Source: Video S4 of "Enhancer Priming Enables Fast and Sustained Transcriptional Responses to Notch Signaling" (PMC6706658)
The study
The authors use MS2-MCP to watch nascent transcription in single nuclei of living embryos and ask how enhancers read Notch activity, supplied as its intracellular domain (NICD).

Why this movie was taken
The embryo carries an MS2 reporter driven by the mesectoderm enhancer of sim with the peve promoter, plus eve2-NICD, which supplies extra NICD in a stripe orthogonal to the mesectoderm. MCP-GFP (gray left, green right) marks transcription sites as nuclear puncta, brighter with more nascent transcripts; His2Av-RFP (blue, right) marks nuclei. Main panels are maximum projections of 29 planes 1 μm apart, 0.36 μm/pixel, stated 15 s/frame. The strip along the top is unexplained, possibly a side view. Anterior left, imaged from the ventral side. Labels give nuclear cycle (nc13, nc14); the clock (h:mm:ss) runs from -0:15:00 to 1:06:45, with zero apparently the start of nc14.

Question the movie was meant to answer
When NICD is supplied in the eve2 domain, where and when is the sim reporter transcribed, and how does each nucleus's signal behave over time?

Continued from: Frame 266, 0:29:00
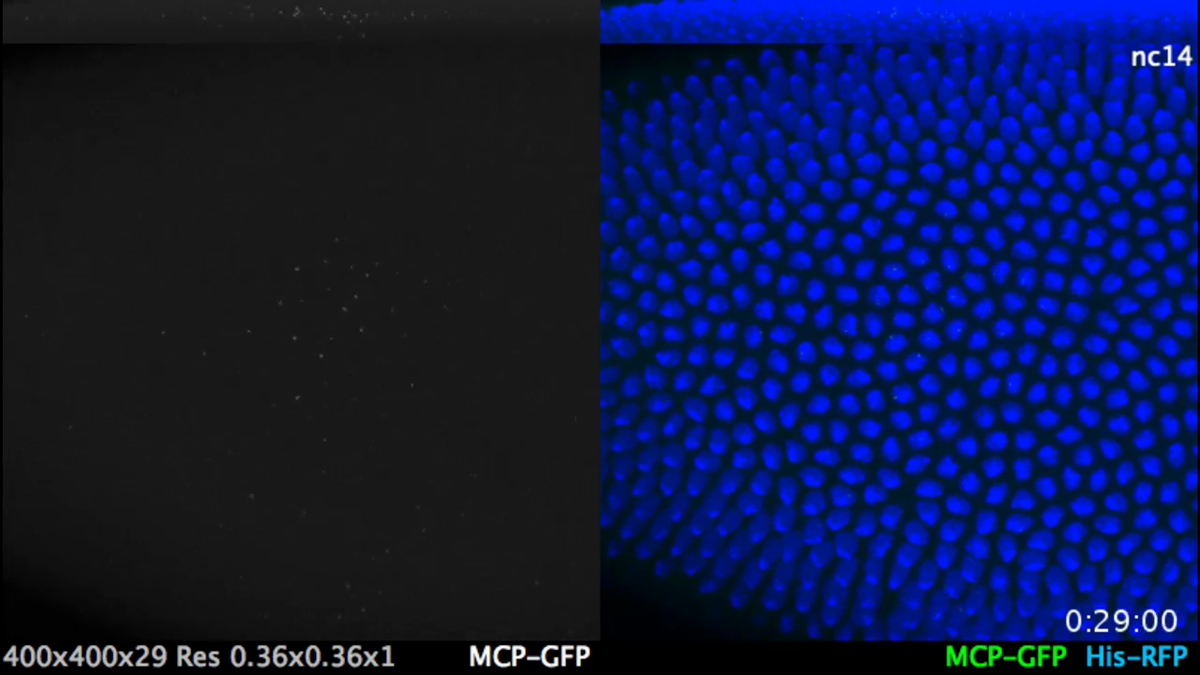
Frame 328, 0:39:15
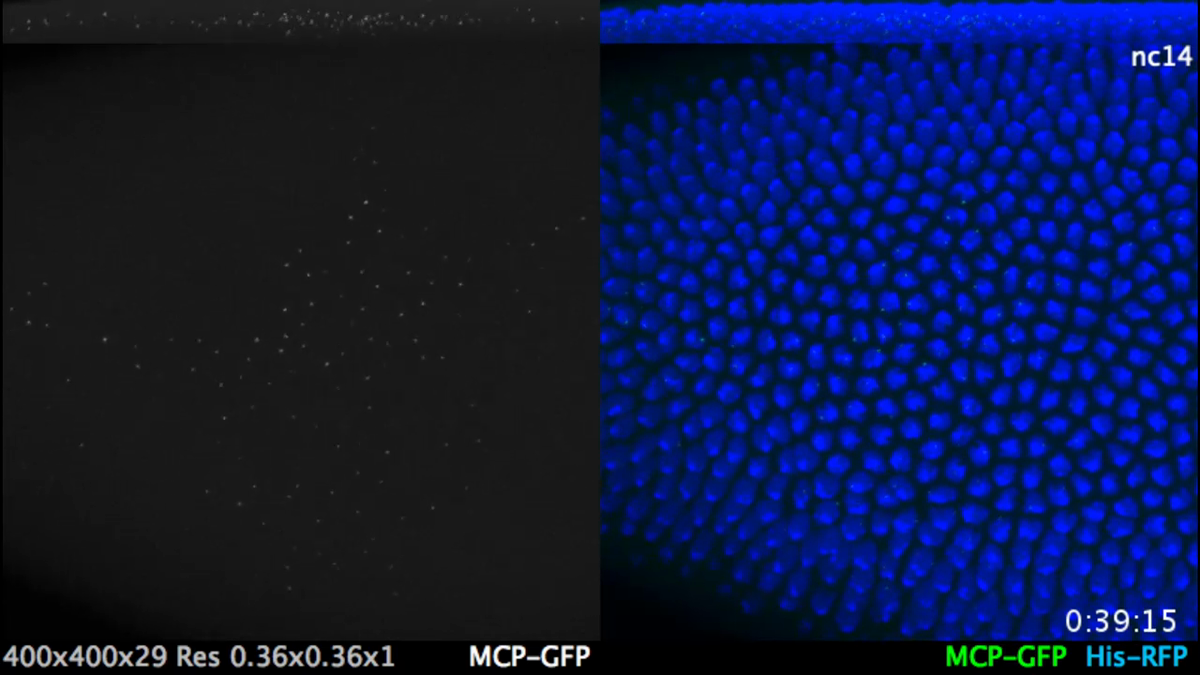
The *sim* reporter is now resolving into two crossing territories, matching two NICD sources. MCP-GFP puncta fill out a broad band reaching toward both flanks, as expected for eve2-NICD, although many nuclei inside it remain silent. From about 32:30, puncta also appeared anterior to the band, then posterior to it; by 39:15 they trace a sparse, oblique, gappy row through it. This is probably one mesectoderm row, answering endogenous Notch, and supports that reading for some earlier outliers.

The earliest lasting loci lay at this row or within about 25 μm on one side of it, and preceded most of the row, so extra NICD advances activation there. On that side loci are brighter and often stay on for ten minutes or more. On the other side they are no fewer but about a third dimmer, and most are followed for only some four minutes at a time. NICD alone therefore does not set the response; the two sides probably differ in Dorsal, Twist or Snail, and nuclei turned away by the embryo's curvature may look dimmer. The mesodermal side cannot yet be identified, so Snail repression remains untested.

Nuclei change little, and no ventral furrow is visible.

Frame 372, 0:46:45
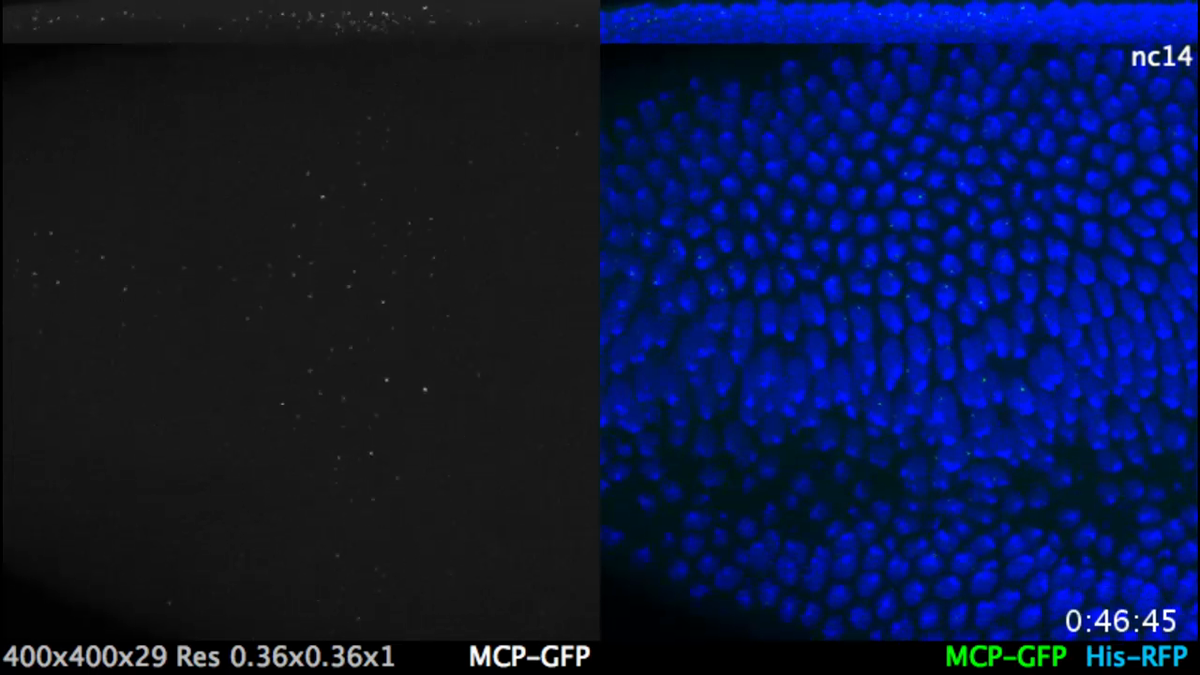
The embryo has begun gastrulating: an invagination running along the anteroposterior axis, most likely the ventral furrow, has opened on one flank. A gap among the nuclei appears anteriorly by about 43:00 and extends posteriorly by 46:45. His2Av-RFP nuclei beside it look stretched or tilted toward it, while rounder nuclei lie beyond. Known work attributes this folding to Twist- and Snail-driven apical myosin contraction. The whole sheet, including the *sim* row, also shifts away from the furrow, so the embryo is probably rolling too.

The mesoderm should therefore lie between the row and the furrow. There the eve2 band is well populated: around 43:00 some twenty-odd MCP-GFP puncta fill it, in roughly a third of its nuclei, and a bright pair persists to 46:45. This is the side with the dimmer, briefer loci. Snail is not imaged, but extra NICD evidently drives *sim* in presumptive mesoderm, at reduced strength. That is specific to this pairing: *sim* or m5/m8 embryos without eve2-NICD show nothing there, and an m5/m8 embryo with eve2-NICD has a band that stops at the row. Light-induced NICD likewise turns on *sim* in mesoderm with Snail present [PMC12898112]. Brightening of the pair could mean stronger transcription or a better view. The gappy row also persists into folding.

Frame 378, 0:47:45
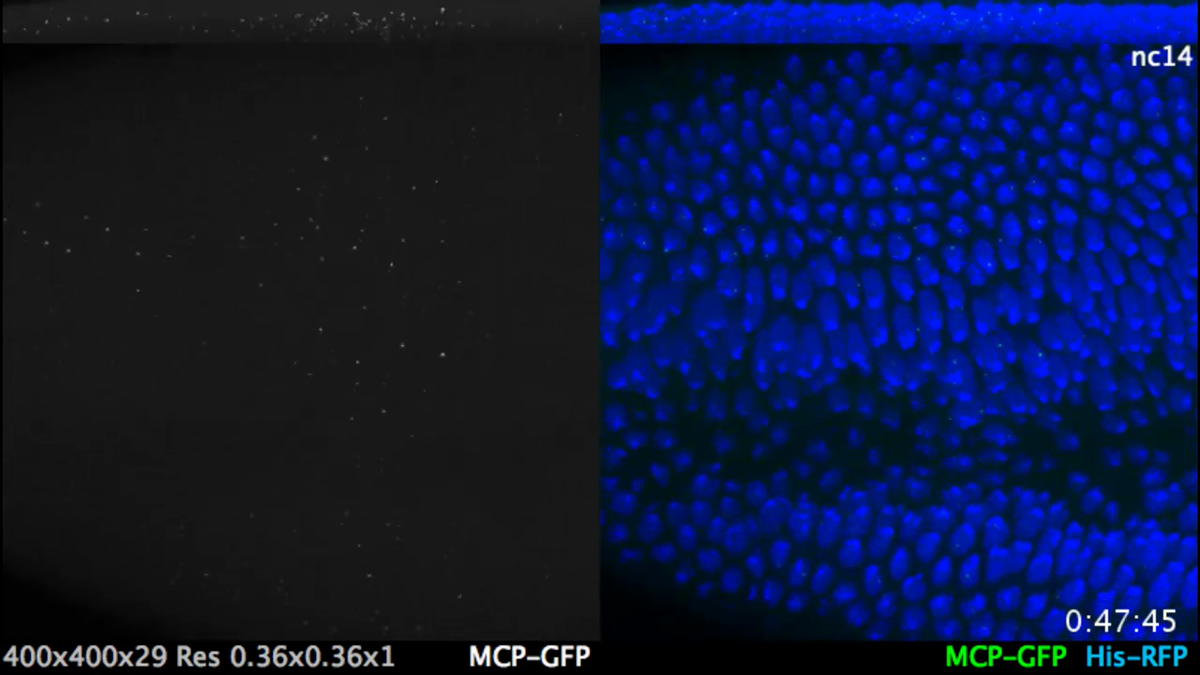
The ventral furrow is deepening while the whole embryo rolls. At 46:45 a cluster of His2Av-RFP nuclei still bridged the gap near its middle. By 47:45 those nuclei have mostly dimmed or been drawn in, leaving a nearly continuous dark trough along the axis, as expected when constricting mesoderm cells sink out of reach of the imaged planes. The near flank, trough and far flank all move the same way, by roughly 9 μm in the minute, with the far flank moving slightly more. The shift I described as "away from the furrow" is therefore mainly rolling, with modest convergence of the flanks.

The *sim* row and eve2 band ride along with the sheet, so the same loci largely stay active. MCP-GFP puncta persist at the furrow's lip, strengthening the case that extra NICD sustains transcription in some probable mesodermal nuclei despite Snail. One of the bright pair has dimmed, which could reflect a burst ending or a changed viewing angle. Faint puncta beyond the trough suggest the band continues there, but no second row is clear.

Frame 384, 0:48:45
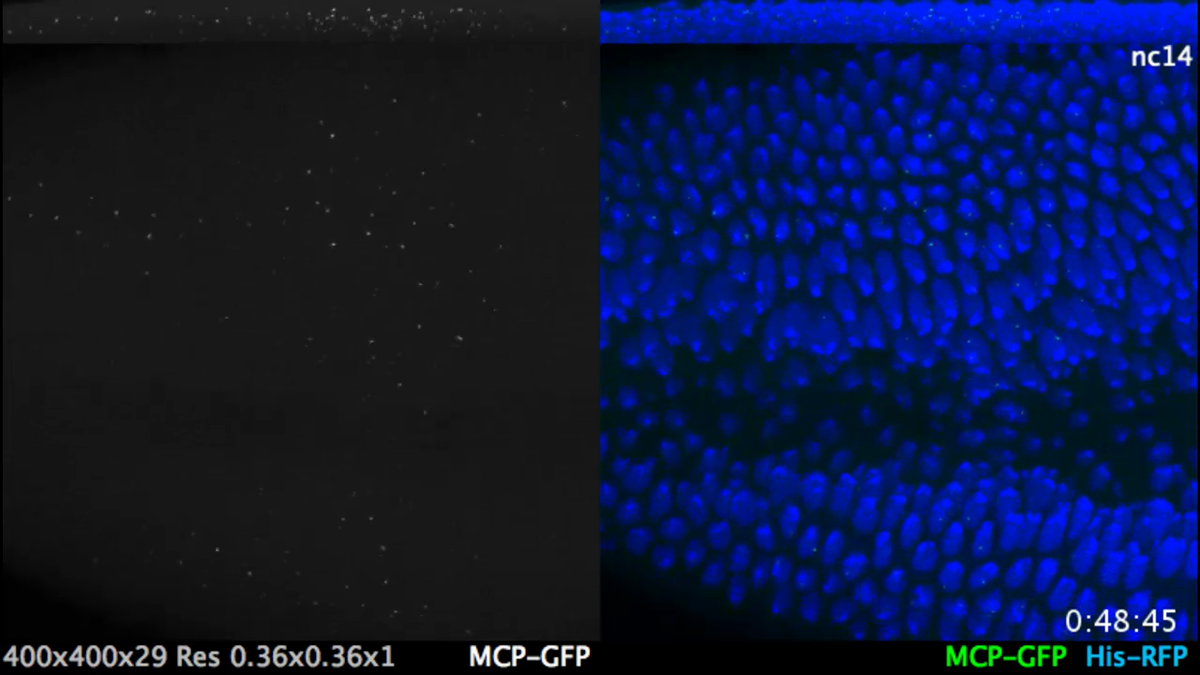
The ventral furrow keeps closing as the roll slows. The *sim* row and near flank have moved about 4 μm this minute, roughly half the previous rate, whereas the far flank has moved about 6 μm the same way. Rolling alone should carry both together, so the excess suggests the far lip is being drawn toward the midline as mesoderm cells constrict and sink. His2Av-RFP nuclei in the trough continue to dim and thin out, including the remnant of the central bridge.

Tissue near the furrow has also slid posteriorly by 3–4 μm, against 1–2 μm farther up the near flank. This could be the first germband extension, but furrowing or tilting could produce it too.

*sim* transcription survives this deformation: most row puncta and the bright pair at the lip can be followed, and a few loci stay active inside the trough. One lip punctum has faded while its neighbours persist, which favours an individual burst ending or its nucleus tilting away over a band-wide shutdown.

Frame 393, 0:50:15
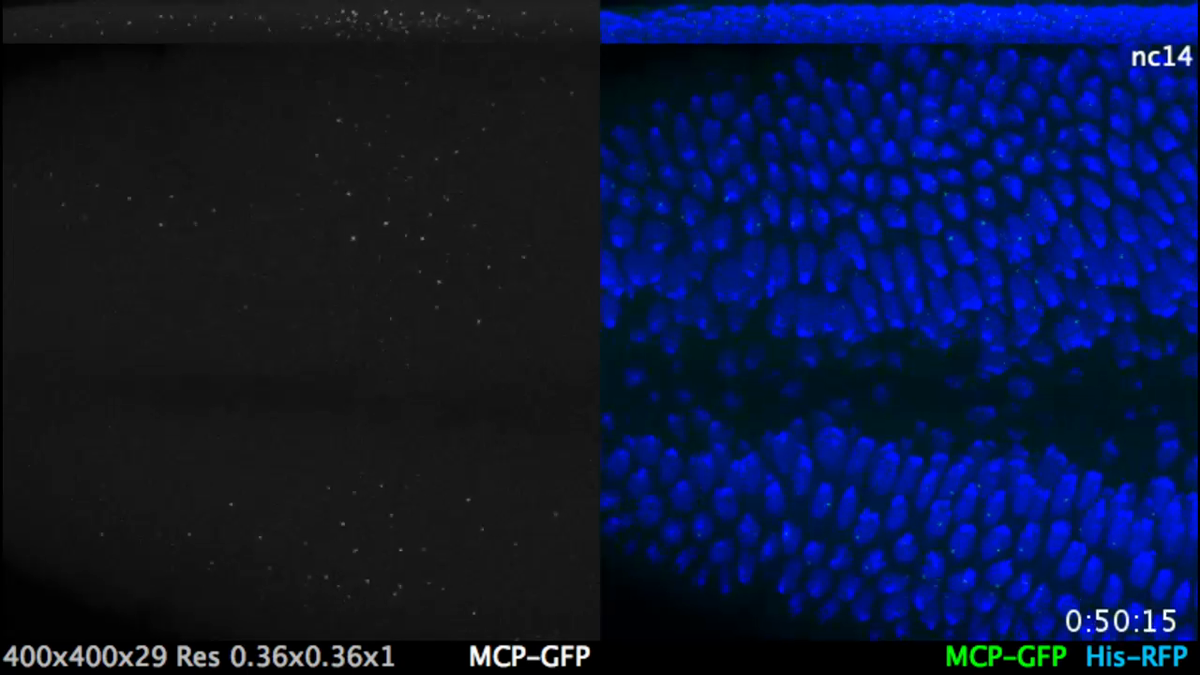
The far flank is now being drawn toward the ventral midline while the roll nearly stops: its nuclei move about 8 μm in 90 seconds, against 1–4 μm the same way for the near flank. Most convergence therefore reflects furrow closure. His2Av-RFP nuclei in the trough fade further as the probable mesoderm sinks.

MCP-GFP puncta there largely fade with them. That could be depth or lost transcription; the movie cannot separate these. At the near lip one of the bright pair persists while its partner is weak.

On the far flank, many more puncta now form an eve2 band continuing across the midline, with scattered ones anterior and posterior to it that may be the second mesectoderm row. Tissue turning into view probably explains much of this gain.

Posterior sliding now affects both flanks by about 3–4 μm, so it is not confined to the furrow; early germband extension or whole-embryo drift both fit.

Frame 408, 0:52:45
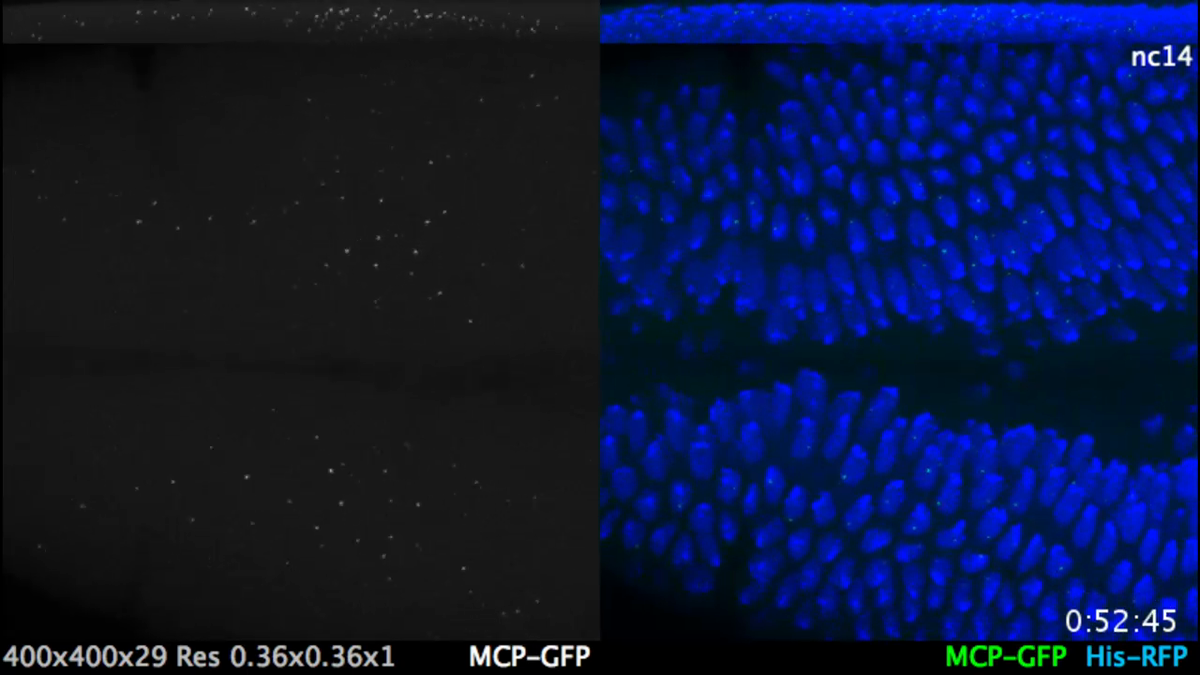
The two flanks are now converging as the ventral furrow closes, and the cephalic furrow is probably forming. The trough narrows to roughly half its former width, and nearly all its His2Av-RFP nuclei have gone. The far flank moves about 10–14 μm toward the midline. The near flank has stopped receding, and parts of it reverse by up to about 4 μm, so this is closure rather than rolling.

Near the anterior end, matching gaps open among nuclei on both outer flanks from about 51:30, as expected for the cephalic furrow. Nearby row loci shift some 4 μm anteriorly, perhaps pulled toward it. This reverses the posterior sliding noted earlier, weakening germband extension as its explanation.

*sim* transcription persists through the folding. Followed far-flank loci now form a clearer, gappy second row, meeting the eve2 band as its partner does, and many near-row loci are brighter than when the furrow opened. Most loci followed between that row and the furrow have meanwhile gone under or faded at the lip; only a few, including the bright pair, are still seen at its edge. Having been caught between the two rows and carried into the furrow, they were most probably mesodermal, which supports NICD-driven activation despite Snail.

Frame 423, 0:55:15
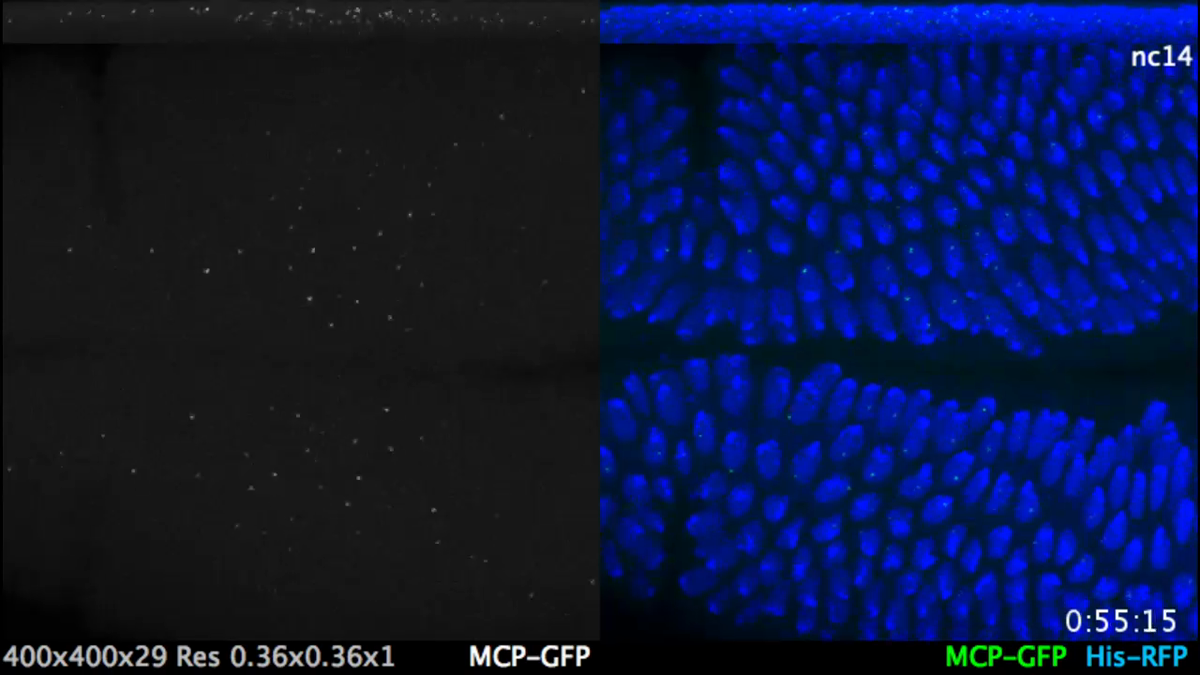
The two flanks are bringing the *sim* rows toward each other as the ventral furrow nears closure. The trough shrinks to a narrow cleft anteriorly but stays wider posteriorly, and its last His2Av-RFP remnants vanish. Trackable loci move about 6–11 μm toward the midline on the near flank and 10–13 μm on the far one, whereas the lips advance much less. Ventral-most cells are therefore probably tilting or rolling over the lips, as expected when mesectoderm comes to flank the closing seam.

The cephalic furrow deepens and extends from both sides toward the ventral midline. Tissue also shifts anteriorly by roughly 6–17 μm, and the cephalic furrow moves with it, so the furrow's pull alone, which I proposed earlier, is insufficient. Anterior loci move farther than posterior ones, so local stretching, possibly early germband extension, may add to whole-embryo drift.

Row loci that can be followed through are now about twice as bright as ten minutes ago, while diffuse MCP-GFP is unchanged. Related work finds that mesoderm invagination itself raises a Notch-responsive enhancer's output, even when NICD is supplied directly [PMC9183233], which fits; a better viewing angle could add to it. The last of the bright lip pair fades at the furrow's edge by about 54:45, as its cell probably turns under.

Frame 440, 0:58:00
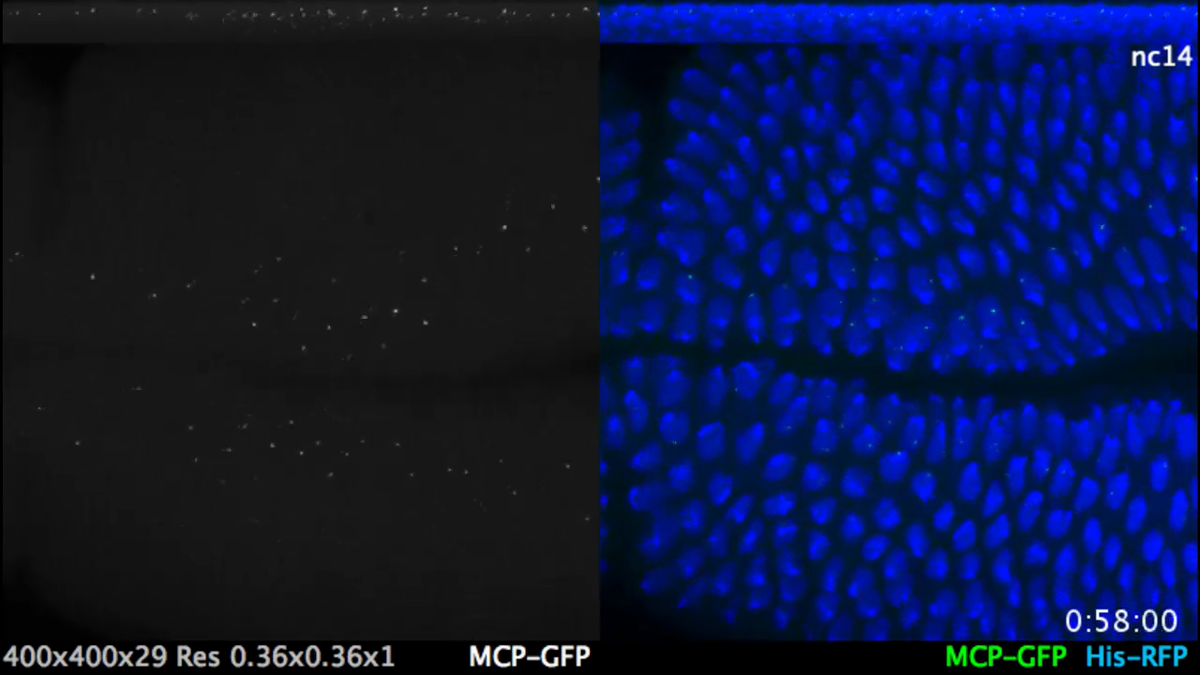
The probable mesoderm is still rolling over the ventral furrow's lips, drawing both *sim* rows inward. Posteriorly the rows advance roughly 20–25 μm each, while the lips move only a few micrometres, so roughly half the tissue between row and lip has disappeared. Anteriorly, where the cleft was already narrow, the rows converge much less. Closure therefore appears to progress from anterior to posterior.

This inward flow is what mesodermal cells between the rows should do. Several MCP-GFP puncta at the near lip fade as His2Av-RFP nuclei there become dim and overlapping; depth or reporter shutdown could explain their loss. Both rows and the central eve2 band keep transcribing, and row loci are about as bright as they get, but the number of visible puncta has begun to fall, by roughly a fifth in these three minutes. The weak lateral puncta look sparser, possibly because NICD is falling there.

The cephalic furrow continues anteriorly by about 11 μm. Posterior row loci show less clear anterior movement, compatible with axial stretching but not proof of germband extension.

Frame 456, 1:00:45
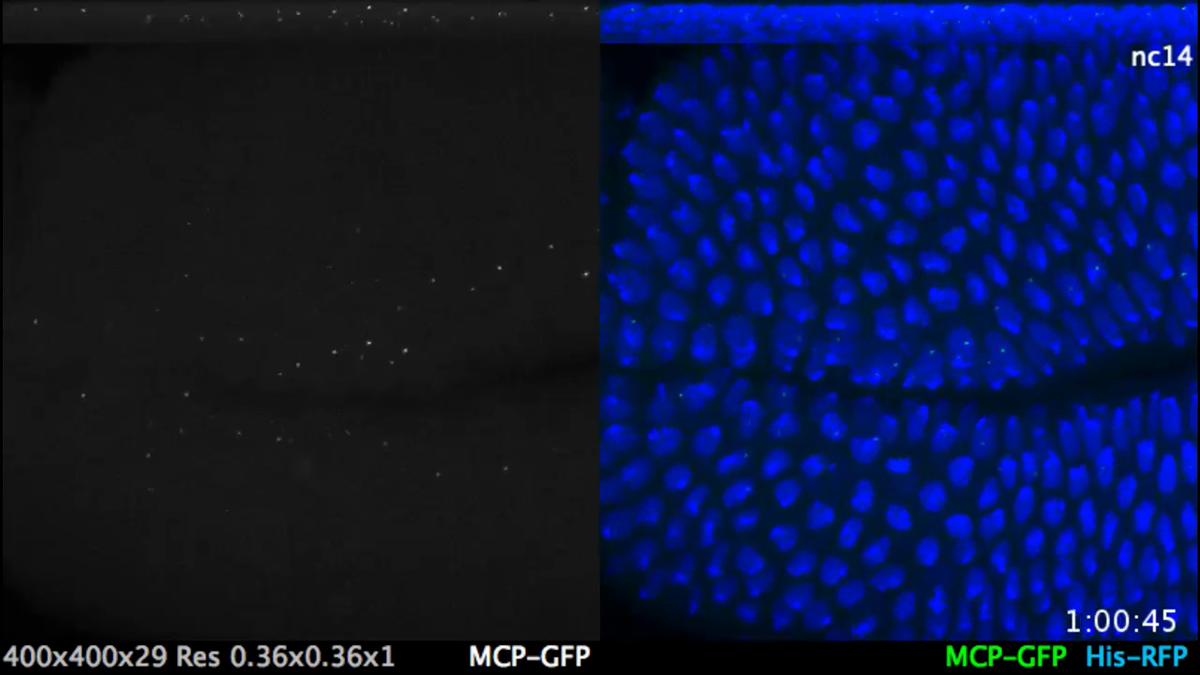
The embryo is sealing the ventral furrow from the anterior end and stretching along its axis, while *sim* transcription wanes. Anteriorly the lips have nearly met, but the cleft remains open posteriorly. Row loci on the flank with the bright lip puncta move another 7–11 μm toward the seam. Those on the opposite flank move less, so some residual rolling is likely.

Anterior loci shift about 14 μm anteriorly, central ones 5–7 μm and posterior ones hardly at all. Uniform drift cannot produce this gradient, so early germband extension is now better supported, though pull from the cephalic furrow may contribute. That furrow has nearly left the field.

MCP-GFP puncta thin markedly on the opposite flank, where most His2Av-RFP nuclei remain at the surface. Burial alone therefore cannot explain the loss. Falling NICD or enhancer inputs probably end transcription locus by locus; a few lip and row loci stay bright, arguing against bleaching as the sole cause.

